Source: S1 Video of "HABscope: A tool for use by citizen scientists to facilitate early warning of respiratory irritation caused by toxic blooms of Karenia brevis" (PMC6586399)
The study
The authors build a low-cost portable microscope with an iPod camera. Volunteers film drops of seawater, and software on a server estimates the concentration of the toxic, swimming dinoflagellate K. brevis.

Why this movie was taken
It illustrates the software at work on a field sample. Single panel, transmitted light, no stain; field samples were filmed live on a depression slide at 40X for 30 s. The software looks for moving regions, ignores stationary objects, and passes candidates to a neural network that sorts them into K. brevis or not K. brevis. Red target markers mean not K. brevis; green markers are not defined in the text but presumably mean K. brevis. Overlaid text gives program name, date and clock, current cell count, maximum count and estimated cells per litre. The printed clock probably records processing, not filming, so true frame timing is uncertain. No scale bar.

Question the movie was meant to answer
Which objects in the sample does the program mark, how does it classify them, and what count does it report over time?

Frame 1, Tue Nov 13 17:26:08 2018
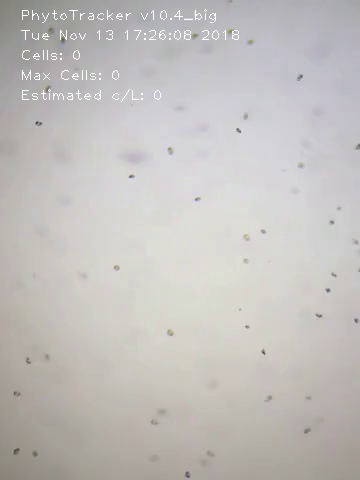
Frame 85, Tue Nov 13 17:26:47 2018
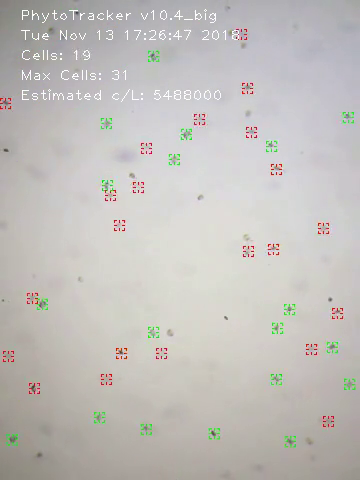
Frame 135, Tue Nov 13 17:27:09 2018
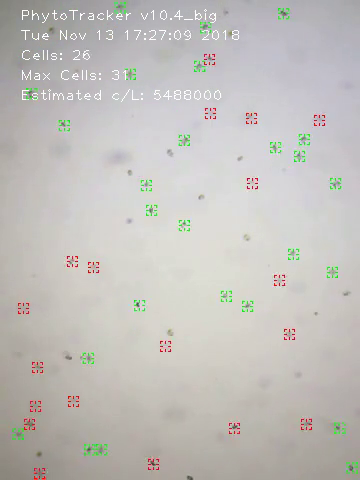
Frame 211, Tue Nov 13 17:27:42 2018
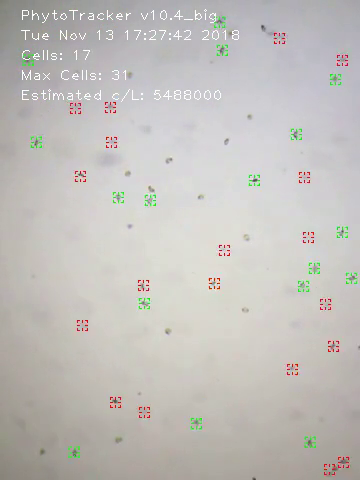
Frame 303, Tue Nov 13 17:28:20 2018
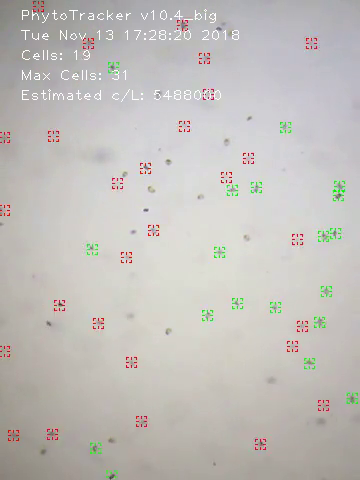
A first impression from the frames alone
Estimated cells per litre rises faster than the maximum count, so the peak-hold readout amplifies brief over-detection. Seen in frames: the overlay pairs maximum 19 with 3,004,000 c/L (frame 26), maximum 28 with 4,744,000 (frame 51), and maximum 31 with 5,488,000 (frames 77 and 85). By arithmetic this is about 158,000, 169,000 and 177,000 c/L per counted cell, so the conversion is not proportional. No single straight line fits the three pairs either: the steps are about 193,000 and then 248,000 per added cell. Inference: a curved or piecewise calibration is applied to the single highest frame. Most sampled later counts lie between about 12 and 29, and reading 19 instead of 31 would give roughly 1.8 times fewer cells per litre. One favourable frame, in which more swimmers happen to be recognisable, therefore sets the warning level. The earlier notes say only that the estimate follows the maximum.

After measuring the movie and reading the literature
Red-tide counter converts its best frame with a kinked scale
A red-tide counting program turns the single highest cell count in its one published video into a concentration using a scale whose steepness changes, and the few highest frames mark real moving spots but catch an unusually large share of them.

What cannot be tested comes first. There is one movie, no manual count of this drop and no published conversion table, so whether the maximum or the median is nearer the truth stays open.

Karenia brevis is a swimming dinoflagellate; the program marks moving cells and converts a count into cells per litre. The first reader's numbers are right. All 9 non-zero pairs read show the estimate changing with the maximum. The conversion is made of straight pieces: 186,400 c/L per cell from 14 to 20 and 248,000 from 28 to 31, crossing at 27, with another change of slope between 4 and 14. The estimate per cell first falls, from 160,500 to 148,000, then rises to 177,000, so 'faster than the count' holds only above 14. A calibration table fits this. The Methods say culture videos were used to make such a scale, but I found neither the table nor the peak-hold rule in the paper.

Does the peak hold amplify over-detection? Counts have median 19 and maximum 31 over 446 kept frames, so the displayed 5.49 million is 1.83 times the value for the median. Counts of 30 or more occur in 4 of 446 kept frames, in three stretches. Of 522 green markers in the highest frames, 3.4% lack a dark moving spot, against 5.0% in ordinary frames and 91% at random positions. Close pairs are few and do not increase beyond what crowding predicts. Empty or doubled marks therefore do not make the peak, although my matcher misses somewhat more overlapping marks there.

One result went against my first reading. From ordinary to peak frames the printed count rises 48%, but moving spots rise only 9%; more of the spots carry green and fewer carry red or nothing. The peak is mainly a moment of favourable recognition, as the first reader also wrote, and not a burst of new swimmers. Whether the extra green calls are correct species calls is untested.

In this movie the risk class would not change: 443 of 446 kept frames show 7 or more cells, and both median and maximum convert to well above the paper's high-risk line of 1,000,000 c/L. In the paper's test no sample was placed too high, while 4 of 19 high ones were placed too low. That argues against a general upward bias, but does not settle it.

My conclusion: a kinked empirical calibration applied to the best frame. Correction for cells missed at high density is a plausible cause, inferred only. Nonlinearity of a maximum-per-frame index is known from underwater video. This is a footnote on an instrument, not biology.

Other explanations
1) Peak hold amplifies spurious detections (empty or doubled marks). For: close green pairs rise from 0.27 to 0.42 per frame, marks without a spot from 0.94 to 1.07 per frame with Cells of 27 or more, and my matcher misses more green marks at the peak (1.37 against 0.66), so overlapping doubles may be undercounted. Against: relative to the square of the count, close pairs do not rise (0.0010 against 0.0014), and the empty fraction does not rise. These few marks cannot account for nine extra. Probability 0.08. A false species call on a real moving spot would pass my test and remains open.
2) Peak hold selects a favourable frame of correct but fluctuating recognition, and this is not calibrated out. For; 1.83-fold median-to-maximum difference; paper silent on the statistic. Against: Figs 2 and 3 lie near 1:1 over their ranges; no upward class errors (0 of 46 low and 0 of 12 medium) in Table 2 and -22% volunteer bias. Probability 0.25 for a real upward bias in the reported value.
3) One smooth curve. Against: quadratic and power residuals exceed rounding. Probability below 0.05.
4) Overlay lag or misreading. Against: checks. Probability below 0.02.

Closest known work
PMC6586399 (source, opened): same pipeline; states that a calibration scale exists and validates its output. New here: the slopes, the knot near 27, and the visible peak-hold rule.
PMC4444247 (opened): baited underwater video; the maximum number in one frame (MaxN) is said to be nonlinear with true abundance and to saturate at high density, and a mean-based index (MeanN) is compared. Same statistic and the same kind of nonlinearity; it has lobsters, human counting and no lookup table. Nearest result. What is left as new is only the instrument detail.
PMC13062942 (passages opened): uses HABscope counts in a respiratory-risk model that over-predicts high risk (bias 4.17); the passages read do not link that to peak counting.

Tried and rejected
Straight-line, quadratic and power fits. Empty-mark and double-mark explanations as the main cause of the peak. My own first reading, that peaks mean more swimmers, was narrowed: moving spots rise only 9% against 48% in Cells. Fixed-threshold marker matching was unreliable and replaced. The replacement failed numerically in frames 585 and 779 (about 70 false hits; images normal), which were excluded. Two scripts gave no output, probably timed out. Fig 2's levels were compared with the table by eye only; no claim. My spot count is not a species count.

